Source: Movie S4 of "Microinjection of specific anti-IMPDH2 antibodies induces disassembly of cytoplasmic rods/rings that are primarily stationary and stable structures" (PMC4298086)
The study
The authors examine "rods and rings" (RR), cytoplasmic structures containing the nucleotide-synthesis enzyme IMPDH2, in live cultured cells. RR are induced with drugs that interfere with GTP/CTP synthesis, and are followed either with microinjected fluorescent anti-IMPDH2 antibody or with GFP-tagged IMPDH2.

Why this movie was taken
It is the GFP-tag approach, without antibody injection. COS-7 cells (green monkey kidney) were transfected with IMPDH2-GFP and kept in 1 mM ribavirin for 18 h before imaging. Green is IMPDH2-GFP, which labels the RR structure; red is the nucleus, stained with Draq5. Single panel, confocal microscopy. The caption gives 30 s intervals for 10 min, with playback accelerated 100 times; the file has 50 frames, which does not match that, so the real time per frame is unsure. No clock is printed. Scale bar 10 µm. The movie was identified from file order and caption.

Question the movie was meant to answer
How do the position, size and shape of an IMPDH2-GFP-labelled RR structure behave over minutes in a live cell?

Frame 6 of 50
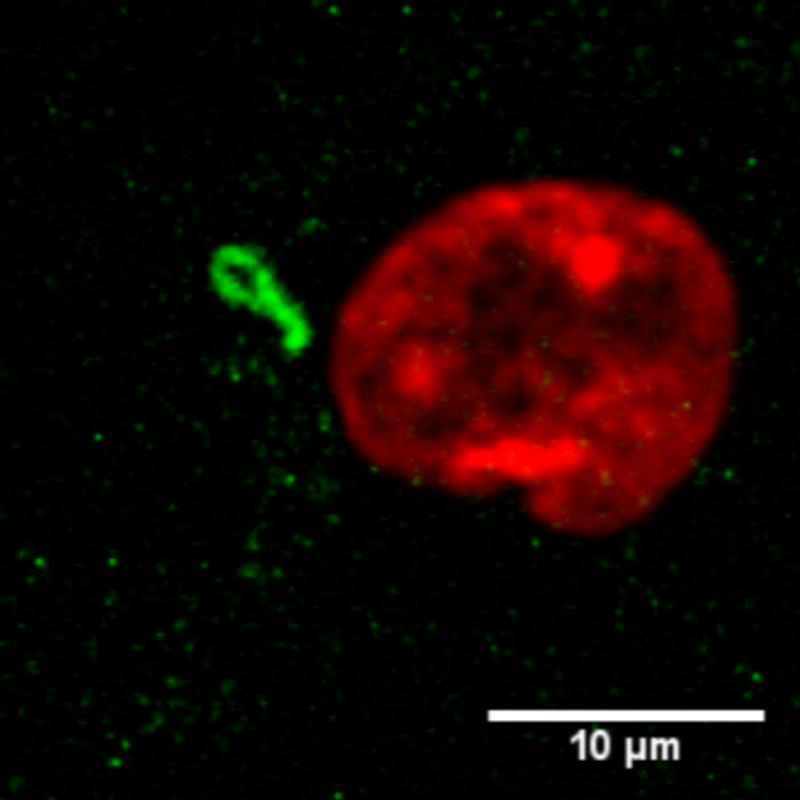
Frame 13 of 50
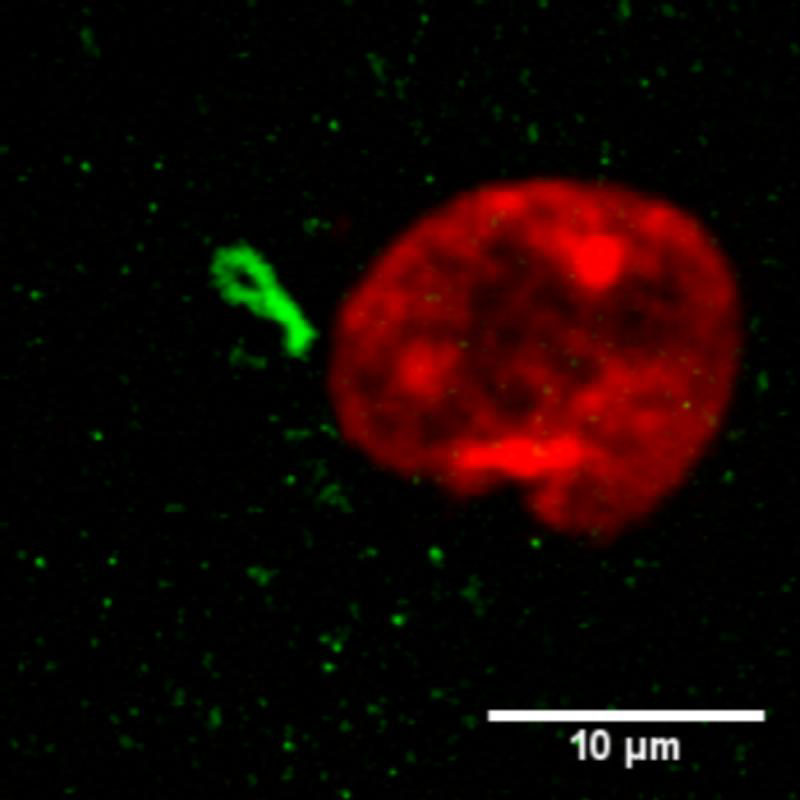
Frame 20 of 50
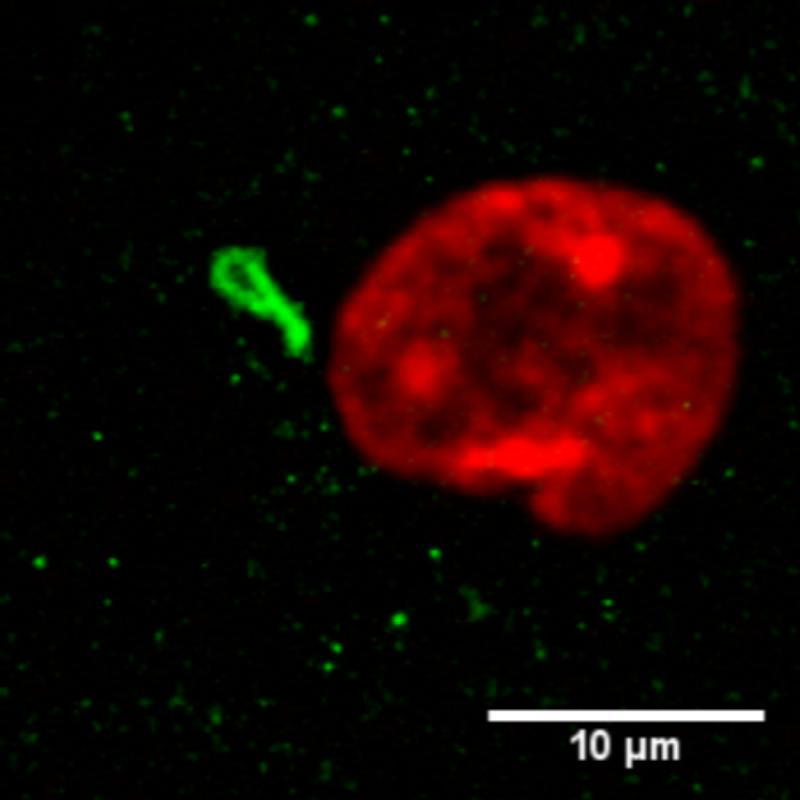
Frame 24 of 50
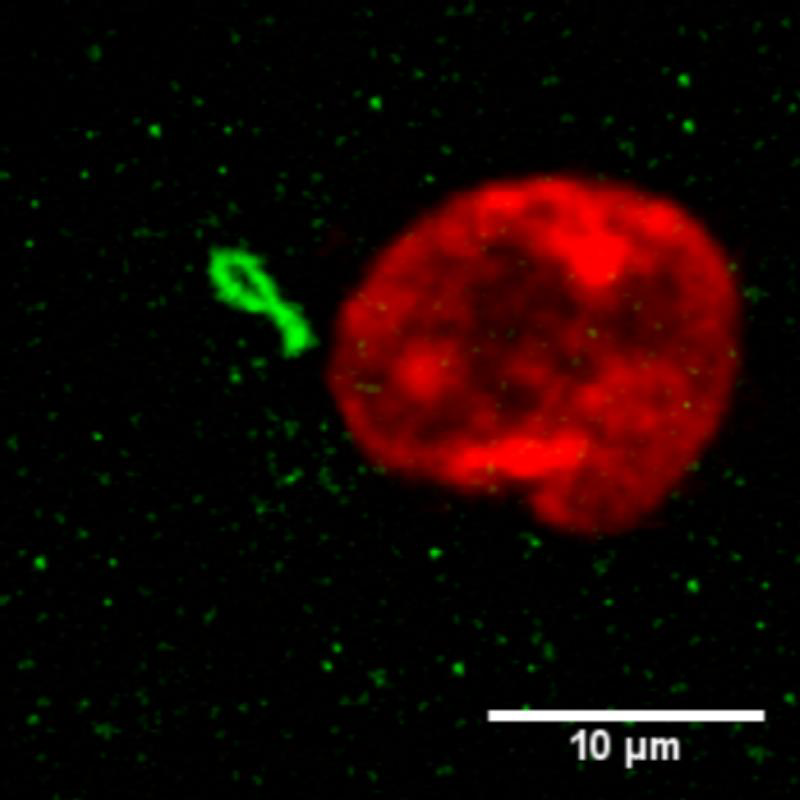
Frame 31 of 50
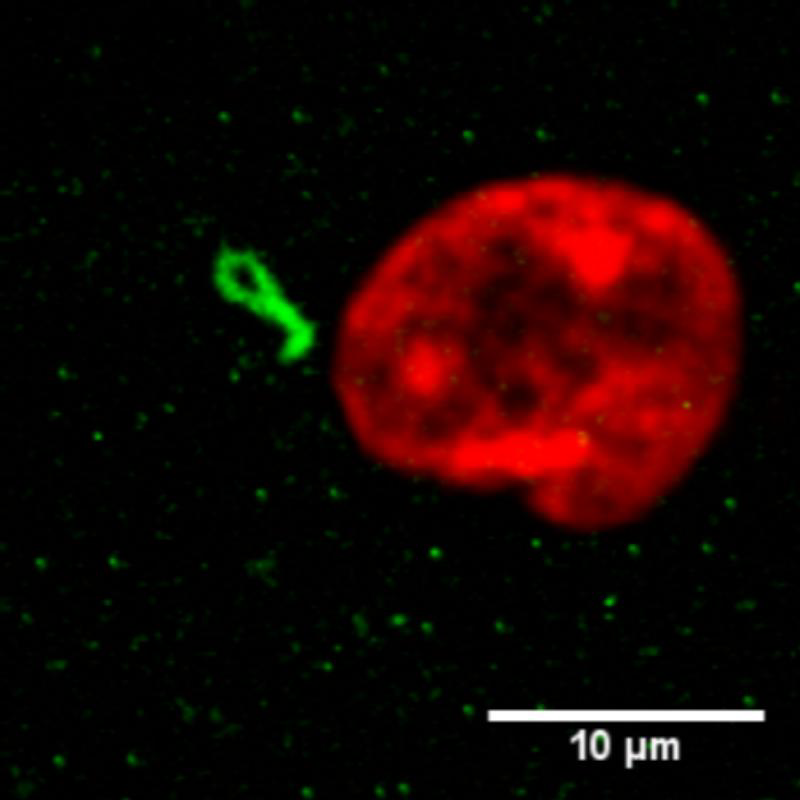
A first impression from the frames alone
Loop opening and foot bending seem to go together at opposite ends of the assembly. My notes followed the two ends separately, but set side by side they mostly coincide. The foot is nearly straight around frames 16-19, as the loop centre fills (19-20). The foot is strongly bent (about 70°) near frame 32, when the loop is clear (29-32). It is relaxed near 37, when the loop is partly filled, and most curled (about 80°) at 40, when the loop is clear. It has eased at 44, when the loop is partly filled, and is bent again at 48-50, when the loop is clear. Inference: if the racket is a twisted closed ring or a twisted bundle, twist stored in the stalk could be traded between an open loop and a curled end, so the ends would be mechanically coupled. The simpler rival is a rigid roll or tilt that shows both features face-on and then hides both. A roll large enough to make a 70-80° bend look straight should also clearly narrow the loop, yet its outline does not visibly shrink. Only about six states are compared, the match is imperfect (the loop is still open at 43 while the foot is easing), and focus could sharpen both ends at once.

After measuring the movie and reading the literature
Loop opening and foot bending: link unproven
In one live cell, a racket-shaped enzyme assembly flexes at its foot while its loop looks more or less filled, but in the 19 recovered camera exposures the two ends are only weakly associated and do not change together from one exposure to the next.

Ribavirin-treated cells gather IMPDH2 into rods and rings. In this movie one assembly is racket-shaped, with a far loop, a stalk and a foot beside the nucleus. The first reader proposed that the loop opens as the foot bends, as if twist were traded along the stalk.

Two needed tests cannot be run here. Twist cannot be measured in single sections, and no other movie opened holds a racket (0 of 3). The mechanism is therefore untested.

The 50 frames are blends of 19 exposures, about 30 s apart by inference. Both ends change by more than added pixel noise. The foot is nearly straight at E5-E6 and bent 51-58 degrees at E11, E14 and E18, less than the 70-80 read by eye. So this assembly flexes, although the paper calls such structures unchanged in shape and size.

The association is weak. Thirteen of 19 exposures fit the proposed pairing, but only 10 of 18 steps do. Angle and loop filling correlate at -0.40, with p between 0.045 and 0.09; autocorrelated noise does as well in 6.5% of runs, and step changes give -0.06. Removing E5-E8 leaves -0.05, while removing other runs of four leaves -0.15 to -0.58. E5-E8 was noticed after the fact.

Some results favour coupling. Dropping the three exposures with an unstable loop ratio raises it to -0.55 (p 0.027). Dropping the four with an unstable angle lowers it to -0.14. Most angle definitions are negative, but a lateral-offset foot measure shows none (-0.08). E3 and E14 break the pattern.

I first suspected a shared section or brightness change. Total signal does track both ends, but it includes the loop filling. Stalk signal, which does not, leaves -0.39, and nuclear focus is only weakly related. This rival stays possible but is weakened. A rigid roll predicts a wider loop with more bend; the measured relation is -0.21.

Simulation makes a strong coupling (-0.8) unlikely; a moderate one remains possible.

The paper's figures and supplements do not show or measure it. Flexing is known: looped IMPDH2 cytoophidia twist into secondary shapes in live HeLa cells. My reading, about 60%, is that both ends flex without a demonstrated link, and that one episode creates most of the impression. Independence is not proven either.

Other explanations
1) Moderate or strong mechanical coupling, including twist exchange: about 12%. For: sign, 13 of 19 exposures, -0.55 in one subset. Against: step changes, E3 and E14, -0.14 in the other subset. In simulation a true -0.8 gives a result weaker than -0.40 in 1% of runs, -0.6 in 17%: strong coupling unlikely, moderate not excluded. Twist itself untested.
2) Shared section, focus or exposure change: about 20%. For: total green signal tracks loop filling (+0.66) and inversely bend (-0.42); partial on total signal -0.16 for the consensus. Against: that signal contains the loop filling. Stalk signal, which does not, leaves -0.39, and is not significantly related to angle (+0.32) or ratio (-0.08); foot signal leaves -0.26. Nuclear focus is weakly related (-0.23, +0.32, n.s.). The test meant to separate this came out mostly against it, so it is no longer part of my best reading.
3) Rigid roll: about 5%. It predicts a wider loop with more visible bend; measured -0.21 median, range -0.36 to +0.08. Small tilts not excluded.
4) Frame blending: about 3%. It makes 50 frames look like more states than 19, but the weak association remains after unmixing.

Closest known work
PMC6220823 (opened, passages), nearest: live OFP-IMPDH2 HeLa cells, section 'The cytoophidium is a flexible structure'; a linear cytoophidium closes into a circle and some circular ones twist into many secondary shapes without breakage (Fig 2B,C, Video S1, 2 min frames). Same: live flexing and twisting of looped IMPDH2 assemblies. Differs: DON, HeLa, larger changes; no comparison of two ends in the passages read. What is left as new is only a 30 s view of small flexing in one ribavirin-treated COS-7 racket; the coupling is unproven.
PMC9569780 (opened, passages): reticular structure of CTPS cytoophidia can give elasticity for bending or twisting; no coupling in the passages read.
PMC3248424, PMC12067766, PMC3517587: search hits only, not opened.

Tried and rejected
A first definition gave rho -0.52, p 0.023; not relied on, as one choice among many, so 64 were swept. The first sweep failed on syntax. Section/exposure as part of the cause, favoured in my first draft, was withdrawn: stalk signal leaves the association at -0.39. Nuclear registration jumped about 9 px at E15, unreliable, unused. The S1 crop clipped the rod, so the whole view is used. Supplement page 4 could not be shown.

